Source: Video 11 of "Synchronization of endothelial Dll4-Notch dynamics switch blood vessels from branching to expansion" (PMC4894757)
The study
The authors follow expression of the Notch ligand Dll4 in mouse endothelial cells during vessel sprouting, under different Vegf levels and Dll4 gene doses, using reporter embryonic stem cells and mice.

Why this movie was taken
It shows vascular sprouts of a living 3Dll4-dVenus embryoid body (one extra Dll4 copy carrying the reporter) in collagen I gel with normal Vegf (50 ng/ml). dVenus is a destabilised yellow fluorescent protein (half-life about 15 min) co-expressed with Dll4. Its intensity is shown as a heatmap, dark blue/purple low to yellow/white high. Confocal z-stacks (40–60 slices) were taken every 30 min from about day six. Scale bar 20 µm. Grey spheres are 10 µm tracking markers added in software, not cells; one sphere at the sprout tip follows its position, and the coloured line is its track (colour probably codes time; not stated). The last frame reads only about 30 min, so the sequence probably replays with overlays; total duration is unsure.

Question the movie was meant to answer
How does reporter intensity vary over time and along a sprout, and how does the sprout tip move?

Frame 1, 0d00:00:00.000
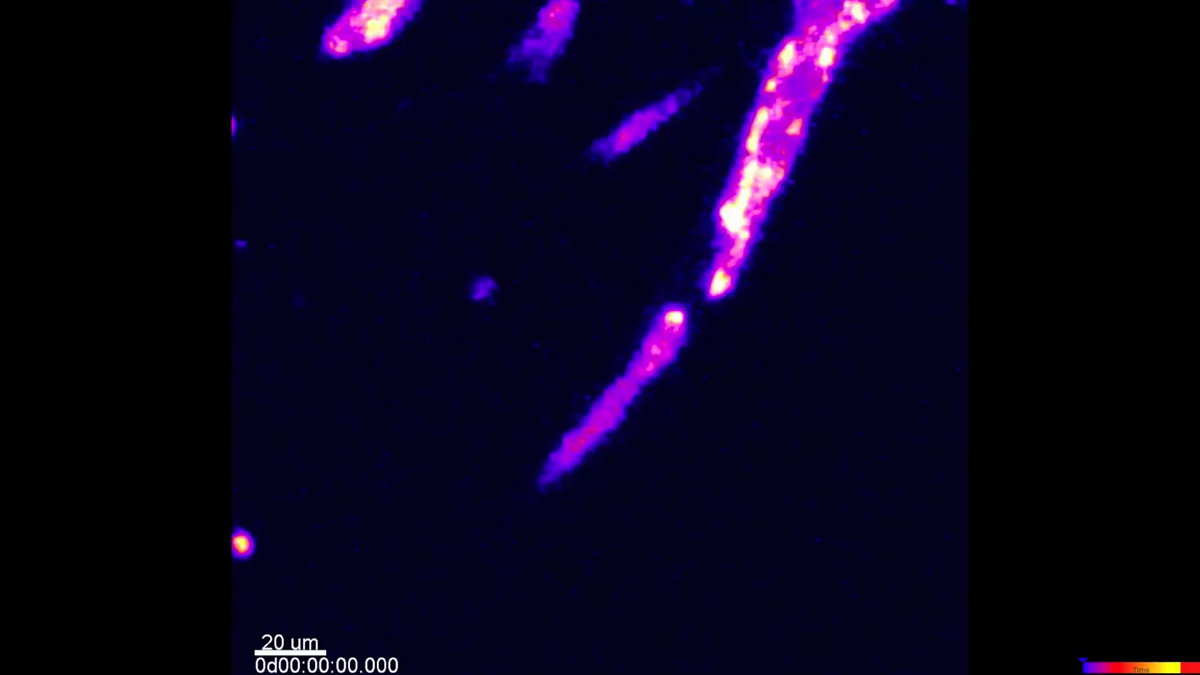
Endothelial cells from this embryoid body are invading collagen I as multicellular sprouts, led by tip cells and followed by stalk cells. In sprouting vessels generally, Vegf acting through Vegfr2 raises Dll4, and Dll4 activates Notch in neighbours, lowering their Vegf responsiveness and their own Dll4. This feedback normally keeps adjacent cells in different, exchangeable states. Here the cells carry one extra, reporter-bearing Dll4 copy under normal Vegf. Because dVenus decays with a half-life of about 15 min, its level should follow recent Dll4 expression, lagged by synthesis and fluorophore maturation, so imaging every 30 min can ask whether cells switch independently or together as the tip moves.

At this starting point, Dll4 reporter expression is already uneven. The thick main sprout has strong dVenus in patches beside weaker regions, while the slender segment ahead of it, some 60 µm long and probably one elongated leading cell, is mostly dimmer, with a strong spot at its rear. So the leading position does not coincide with highest reporter, although sprout thickness may inflate the trunk's signal. The dark gap between them could be a low-expressing cell, a thin bridge or true separation; only reporter is visible. Neighbouring sprouts also differ in level. Dynamics cannot yet be judged.

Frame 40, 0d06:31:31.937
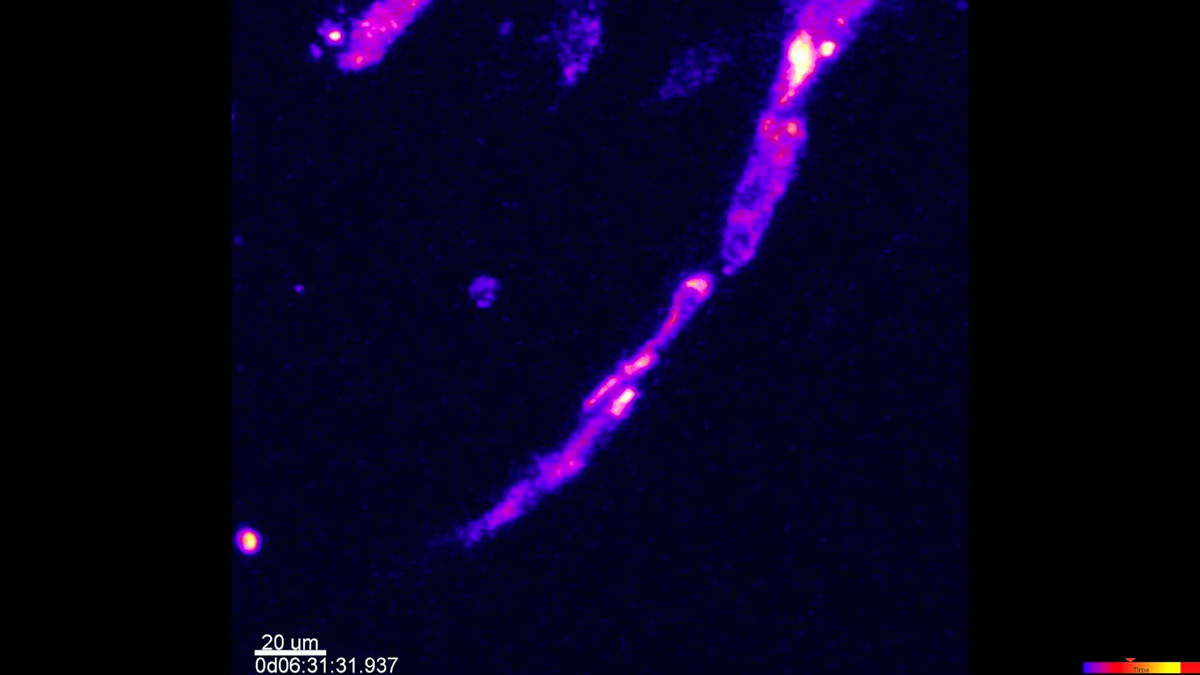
The leading endothelial cell advances in two phases while a neighbour catches up from behind. Over the first five hours its rear moves forward more than its front, shortening it to under 50 µm. By 6.5 h its front has pushed out again, about 15 µm in 90 minutes, while its rear stays put, probably a switch from rear retraction to renewed protrusion.

The high-reporter cell at the front of the trunk stays there until about 4 h, then moves out along the leader's path. By 6.5 h its front lies beside the leader's rear, two bright streaks in parallel. This could precede a change of leader, but none has occurred. Its passage across the dark gap makes a low-reporter bridge or shared matrix track more likely than true isolation.

The trunk behind the departed cell now shows weaker dVenus, although a strong patch remains further back. Departure, thinning and reduced Dll4 expression may all contribute; uniform bleaching fits poorly because the leader stays bright. Nearby cells also fade, so some coordinated decline is possible but unproven.

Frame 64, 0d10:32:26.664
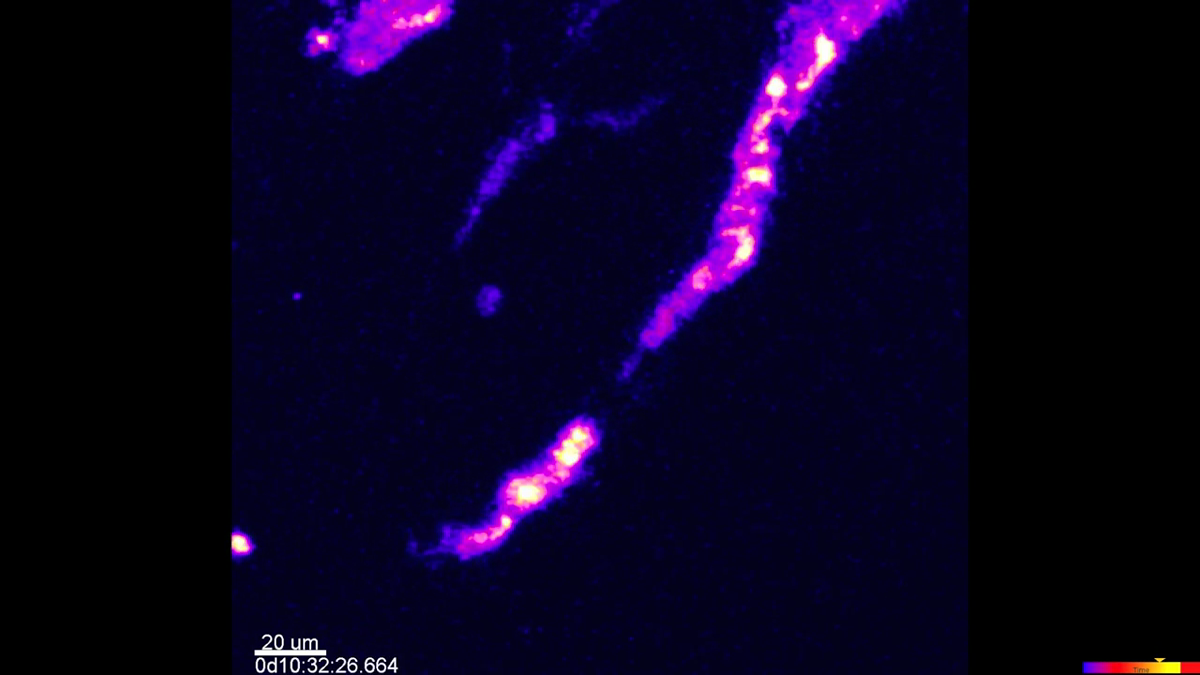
The two leading cells pull together as a compact pair, lose ground at the front, and the trunk then extends after them. In the first two hours the follower's rear moves forward about 40 µm while the pair's front gains about 15-18 µm by 8 h and then stalls, so the pair shortens from about 100 to 76 µm, probably by rear contraction against an anchored front. Between 9.5 and 10 h that anchorage seems to fail: the front recoils about 17 µm as the rear keeps creeping forward, squeezing the pair to roughly 50 µm, and by 10.5 h a thin process is pushing out again. Faint reporter in the widened gap supports a thin connection, without proving it. From 8.5 h the trunk tapers and its body advances about 25 µm, with a fainter tip some 10 µm beyond, closing more than half of that gap.

Reporter rises strongly where the pair overlaps by 8.5 h, before the recoil, then spreads into several patches by 10.5 h. Compaction and overlap could concentrate dVenus, so higher Dll4 expression is likely but unproven. The trunk's earlier decline reverses as bright patches return while it lengthens, which favours renewed expression. A neighbouring cell stays dim yet extends over 50 µm, arguing against a global brightness change and showing that high Dll4 reporter is not needed for movement. No leader exchange is resolvable.

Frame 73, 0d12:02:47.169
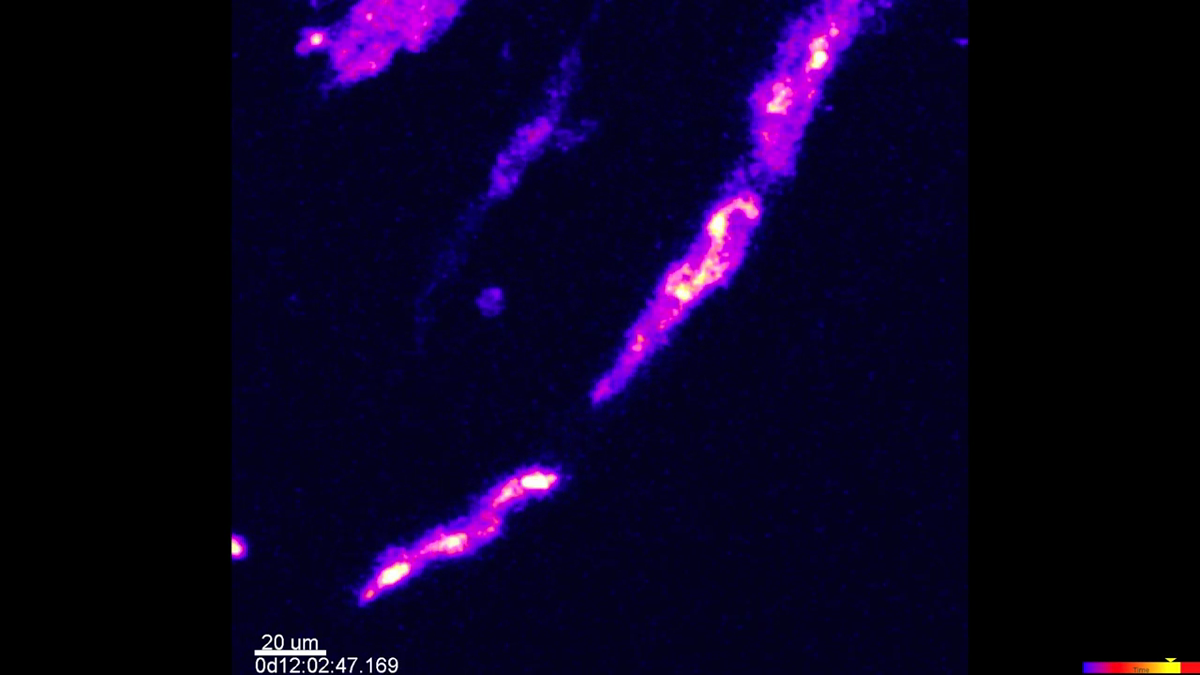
The leading pair now moves forward as a unit, its front alternating between probing and filling. The bright body at the front advances about 17 µm by 11 h, pauses while a faint filament reaches ahead, then gains another 10–12 µm by 12 h. That filament is no longer visible, and the body points to one side of where it lay, consistent with exploratory protrusion and steering. The rear follows more steadily, about 17 µm in total, so the pair thins rather than contracting.

Behind it, the trunk front resolves into a tapered, roughly 75 µm unit joined by a dim neck to the cells behind, which also advance. This suggests serial migration of one or two cells, not simple trunk elongation.

dVenus stays high at the pair's rear, weakens mid-pair and appears strongly near the front by 11.5 h. Fresh Dll4 expression or a shifted cell body could explain this; a leader exchange cannot be identified. The dim neighbouring cell extends a fine process over 20 µm between 11.5 and 12 h, again showing movement with low reporter.

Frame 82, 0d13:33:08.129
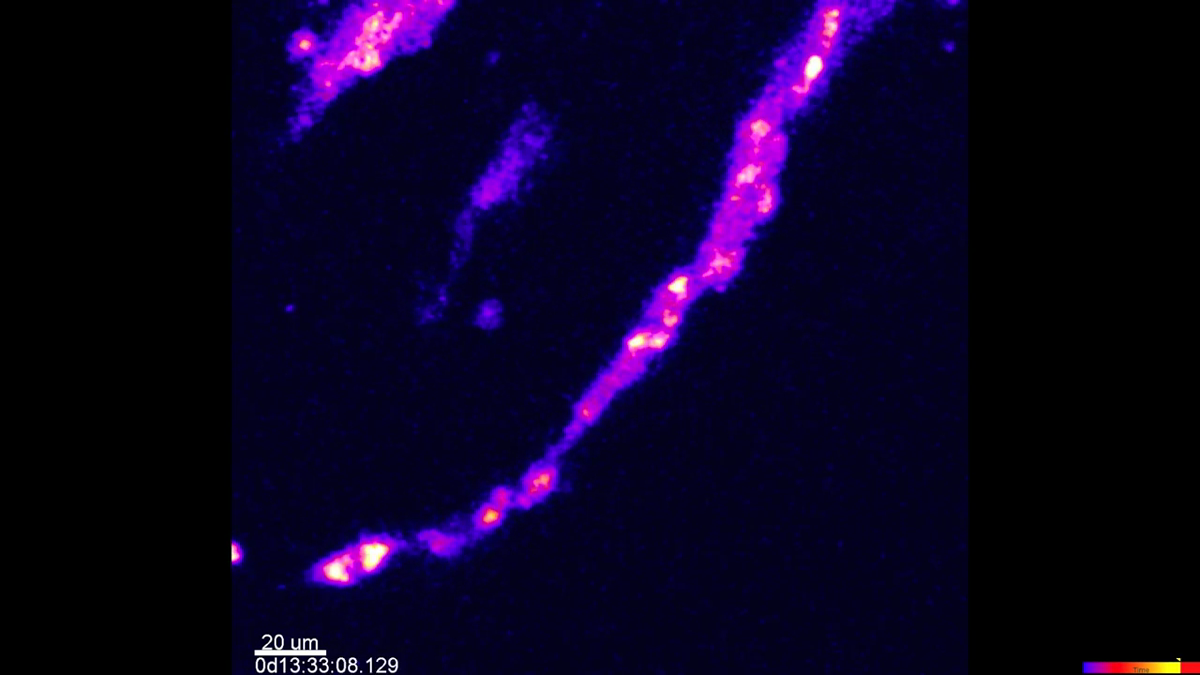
The trailing endothelial cells catch up with the leading pair, so the reporter-positive sprout becomes nearly continuous. The trunk front advances about 18 µm and reaches the pair's rear by 13 h, while the neck behind it fills in. This supports serial migration along a shared path, though junctions are not visible.

The pair stretches first: its rear stays anchored while the front gains about 20 µm by 13 h, becoming forked. A faint process seen at 12.5 h disappears as the tip turns away from it, again suggesting exploration and steering. By 13.5 h the tip has drawn back about 7 µm into a compact front body.

The pair's rear keeps a bright dVenus core until 13 h, although its total signal is already falling by 12.5 h, before the trailing cells touch it. It then loses about a third of its remaining signal within 30 minutes with little further change in width, so a partial fall in Dll4 expression fits better than thinning alone, given the reporter's half-life. Notch signalling from the arriving cell could add to the drop but cannot have started the decline through that contact; a shift of cytoplasm forward is also possible. The compacted front is now brightest, so concentration may mimic induction. A separate sprout brightens as it extends, making a uniform imaging change unlikely.

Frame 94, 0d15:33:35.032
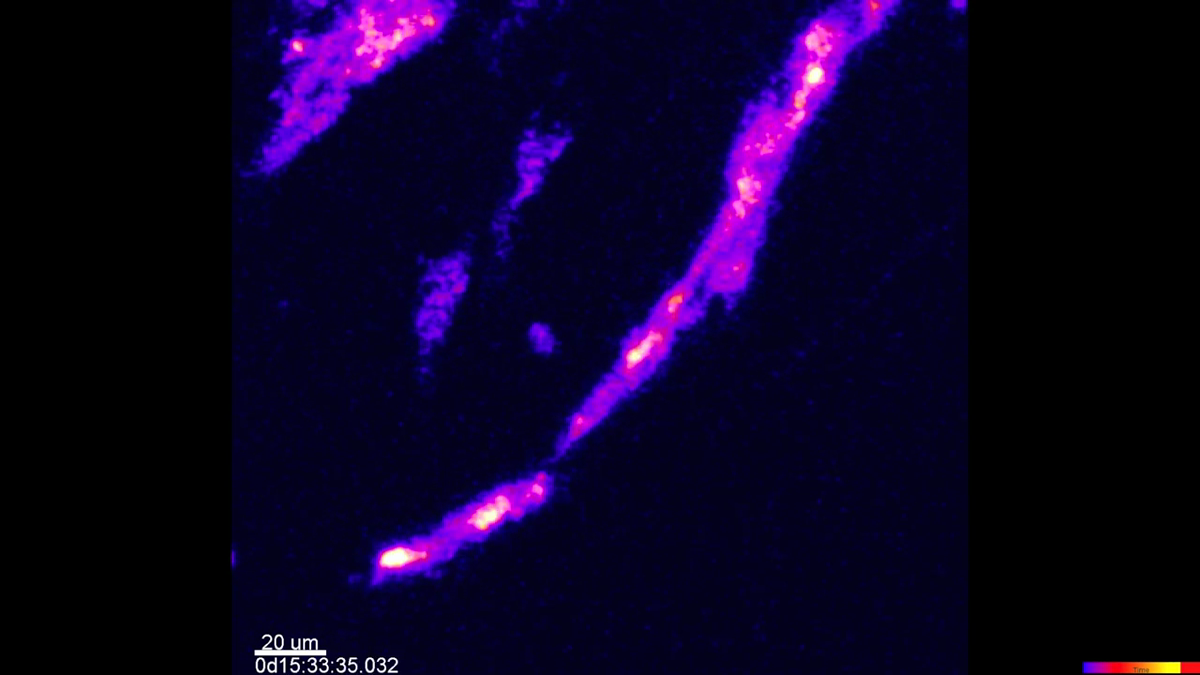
The leading endothelial pair switches from advance to net retraction, probably because its front loses matrix grip while its rear stays anchored. The front withdraws about 8 µm by 14 h, briefly re-extends a pointed process, then withdraws again, ending about 18 µm back. The pair shortens from roughly 77 to 58 µm, and its weak middle fills in.

The apparent join with the trailing cells is not stable: their thin front dims or withdraws by 14 h, then re-extends almost to the pair by 15.5 h. Further back, the trailing unit and trunk front come to overlap side by side, suggesting cells sliding past one another.

dVenus at the front peaks as it compacts at 14 h and eases as it re-spreads, so concentration explains part of its brightness. Mid-pair dVenus then rises, possibly through renewed Dll4 expression.

The dim neighbour branches, then reporter fills its process about 40 µm ahead while some remains behind, consistent with cell-body translocation or two cells separating. Another sprout also advances, so the retraction is local.

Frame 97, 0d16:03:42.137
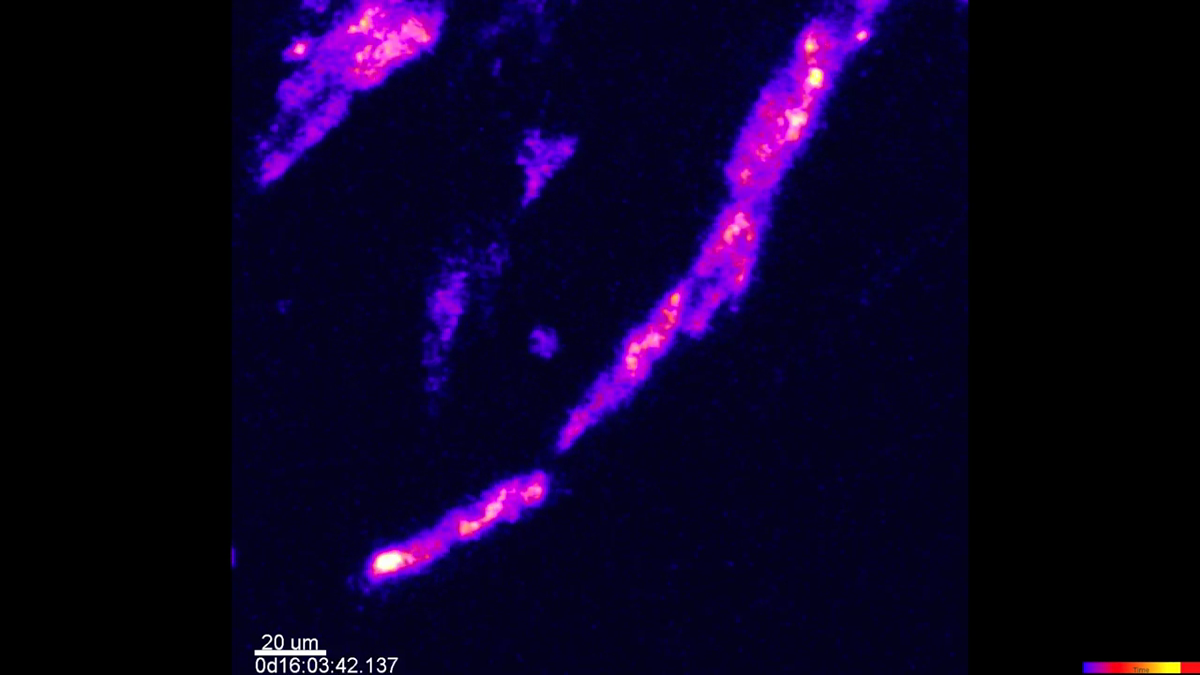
The leading pair stops retracting and holds position, while cells behind it keep moving up the shared path. The pair's front edges forward only 2–3 µm and its rear stays put, suggesting the front has regained some matrix grip. Mid-pair dVenus spreads into a weaker band reaching the rear without obvious shortening or widening, so intracellular redistribution or modestly lower Dll4 expression fits better than compaction. The front stays brightest.

The trailing unit's fine tip pulls back slightly, leaving the gap open. Behind it, the trunk front slides about 12 µm farther alongside it and brightens; a new waist separates it from the trunk. This strengthens the earlier idea of individual cells sliding past one another, although brightening could reflect packing as well as Dll4 induction.

In the dim neighbour, the forward body thins and dims as its process extends several micrometres, while faint reporter trails toward a now compact rear body. The lingering strand leaves one stretched cell or two separating cells equally possible.

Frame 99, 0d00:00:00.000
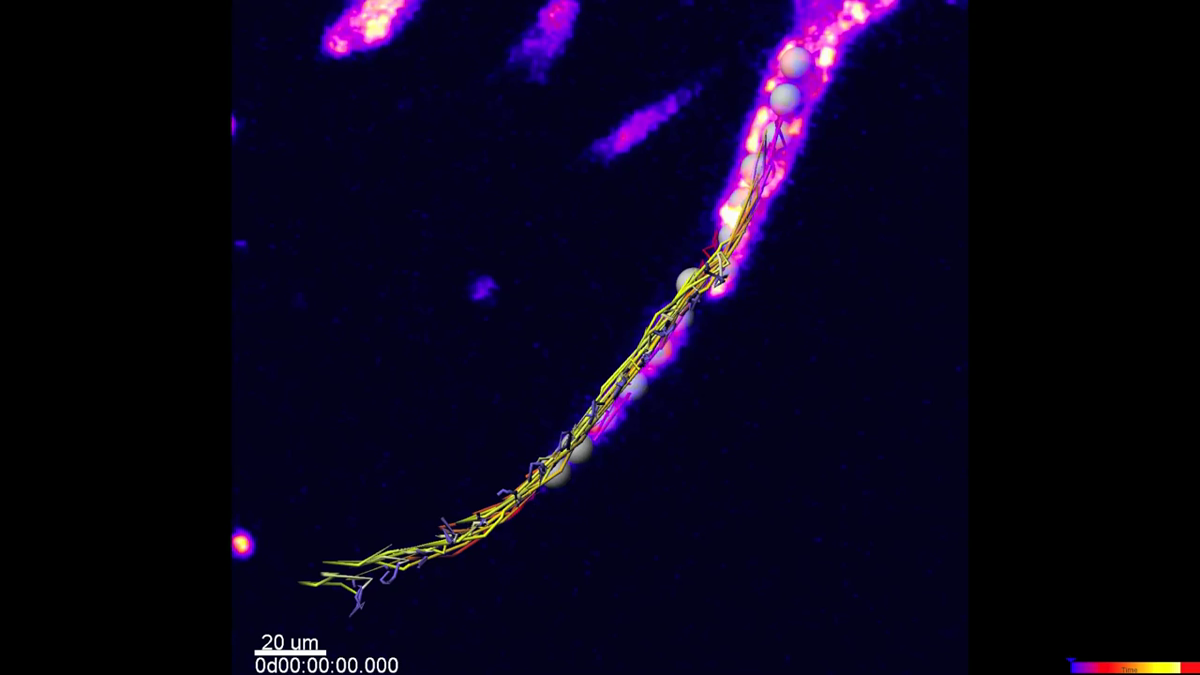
The biological clock has returned to the start rather than the sprout retracting: the same endothelial cells reappear with tracking added, so the sudden return of strong trunk dVenus is not Dll4 induction.

The overlay summarises how the sprout travelled. Its tip made about 60 µm of net progress over 16 h, roughly 4 µm/h, with the tracks reaching nearly 20 µm farther before the late withdrawal. They keep to a narrow corridor but spread at the front, consistent with exploratory steering there and followers using an established matrix path. The corridor runs several micrometres beside the starting leading segment, so the sprout shifted sideways, perhaps under tension or through gel movement.

About a dozen markers, roughly 10 µm apart, line the sprout from trunk to tip. They probably sample positions for comparing reporter over time, not individual cells, so parallel tracks cannot settle leader exchange or prove serial migration, and dVenus changes at a point may reflect cells moving through it.

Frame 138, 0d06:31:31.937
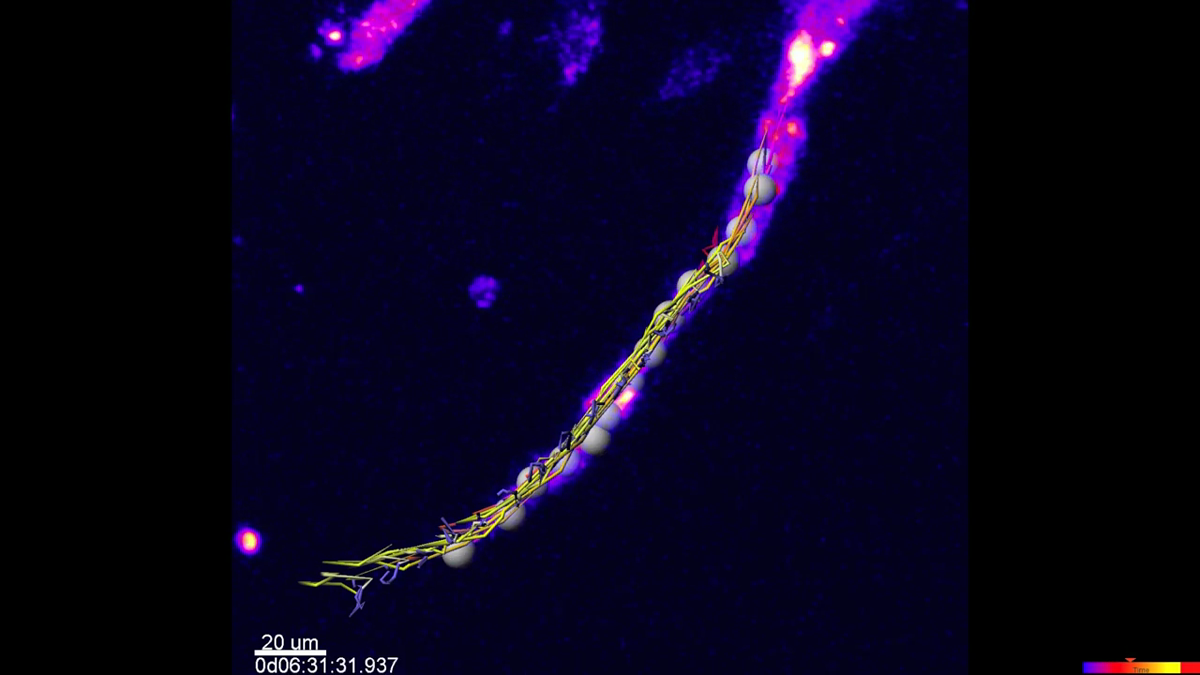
The tip cell moves haltingly, then in a burst, and its foremost part carries little Dll4 reporter throughout. The tip marker gains about 12 µm by 2 h, slips back a few micrometres, and reaches roughly 19 µm by 5 h. Isolated objects in the gel drift about 5 µm toward the trunk over the first two hours and then return, so relative to the gel the early gain is nearer 17 µm and little is added from 2 to 5 h. The tip then covers 17–18 µm in 90 minutes, a burst that drift does not explain and that matches the renewed protrusion seen earlier, perhaps after firmer matrix grip.

During that burst the rearmost marker also jumps about 20 µm, although the trunk's reporter front does not advance. The markers therefore broadly keep pace with the tip rather than follow cells, so a falling signal at one can mean it passed a dimmer cell.

Trunk dVenus drops within 1–2 h, before the front cell departs, which supports falling Dll4 expression as part of the early decline. The front cell brightens modestly again at about 4 h, before moving out.

The markers stay centred on the reporter even where the bundle of tracks runs beside it, so the offset mainly reflects small sideways shifts of the sprout within its corridor over time.

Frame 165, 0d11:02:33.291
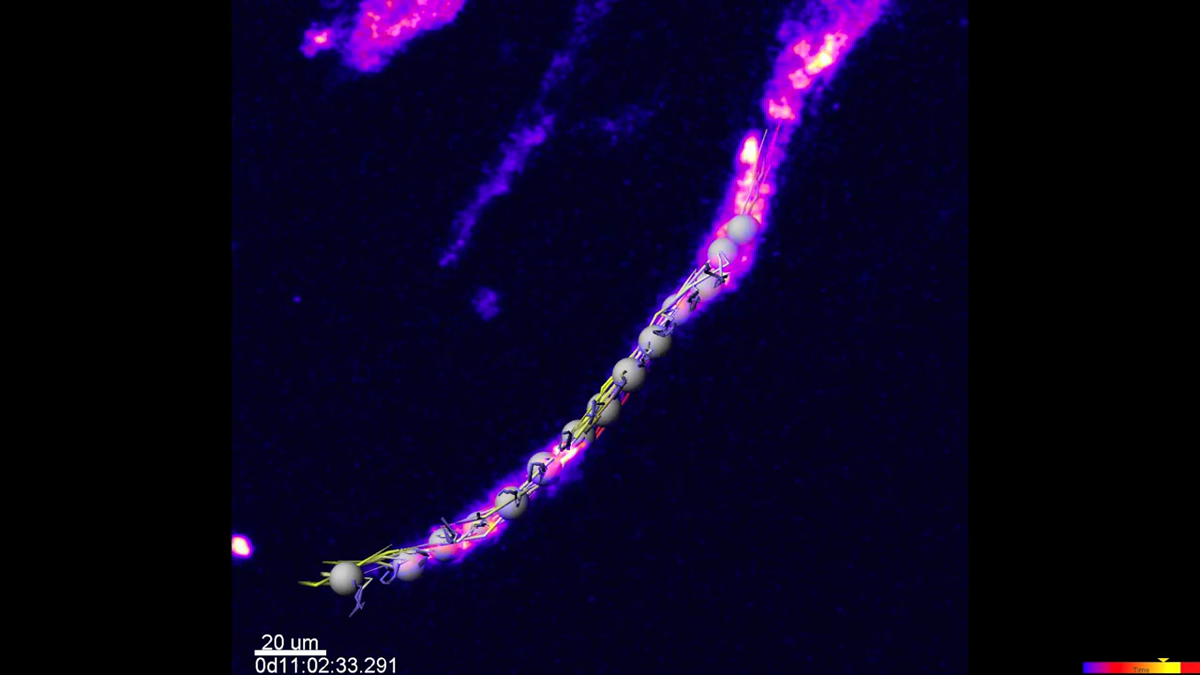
The sprout tip moves in a cycle of burst, pause, retraction and second burst. The tip marker gains about 12 µm between 7 and 8 h and then wavers by about 6 µm. It recoils some 14 µm in the half hour before 10 h and surges about 30 µm by 11 h. Lost matrix grip followed by new protrusion would explain the recoil and surge. The leading cells' dVenus is compact and strong at 10 h, as the tip recoils, so concentration may contribute to that brightness. By 11 h the marker lies over 10 µm ahead of most reporter, consistent with a thin, reporter-poor process leading a brighter cell body.

The rearmost marker slides back along the trunk, then forward nearly 30 µm with the final surge, again following the tip rather than a cell. Its shift uncovers a bright trunk streak, which cannot be read as sudden Dll4 induction.

The dim neighbour also accelerates, extending over 20 µm in the last hour, so rapid extension does not require high dVenus.

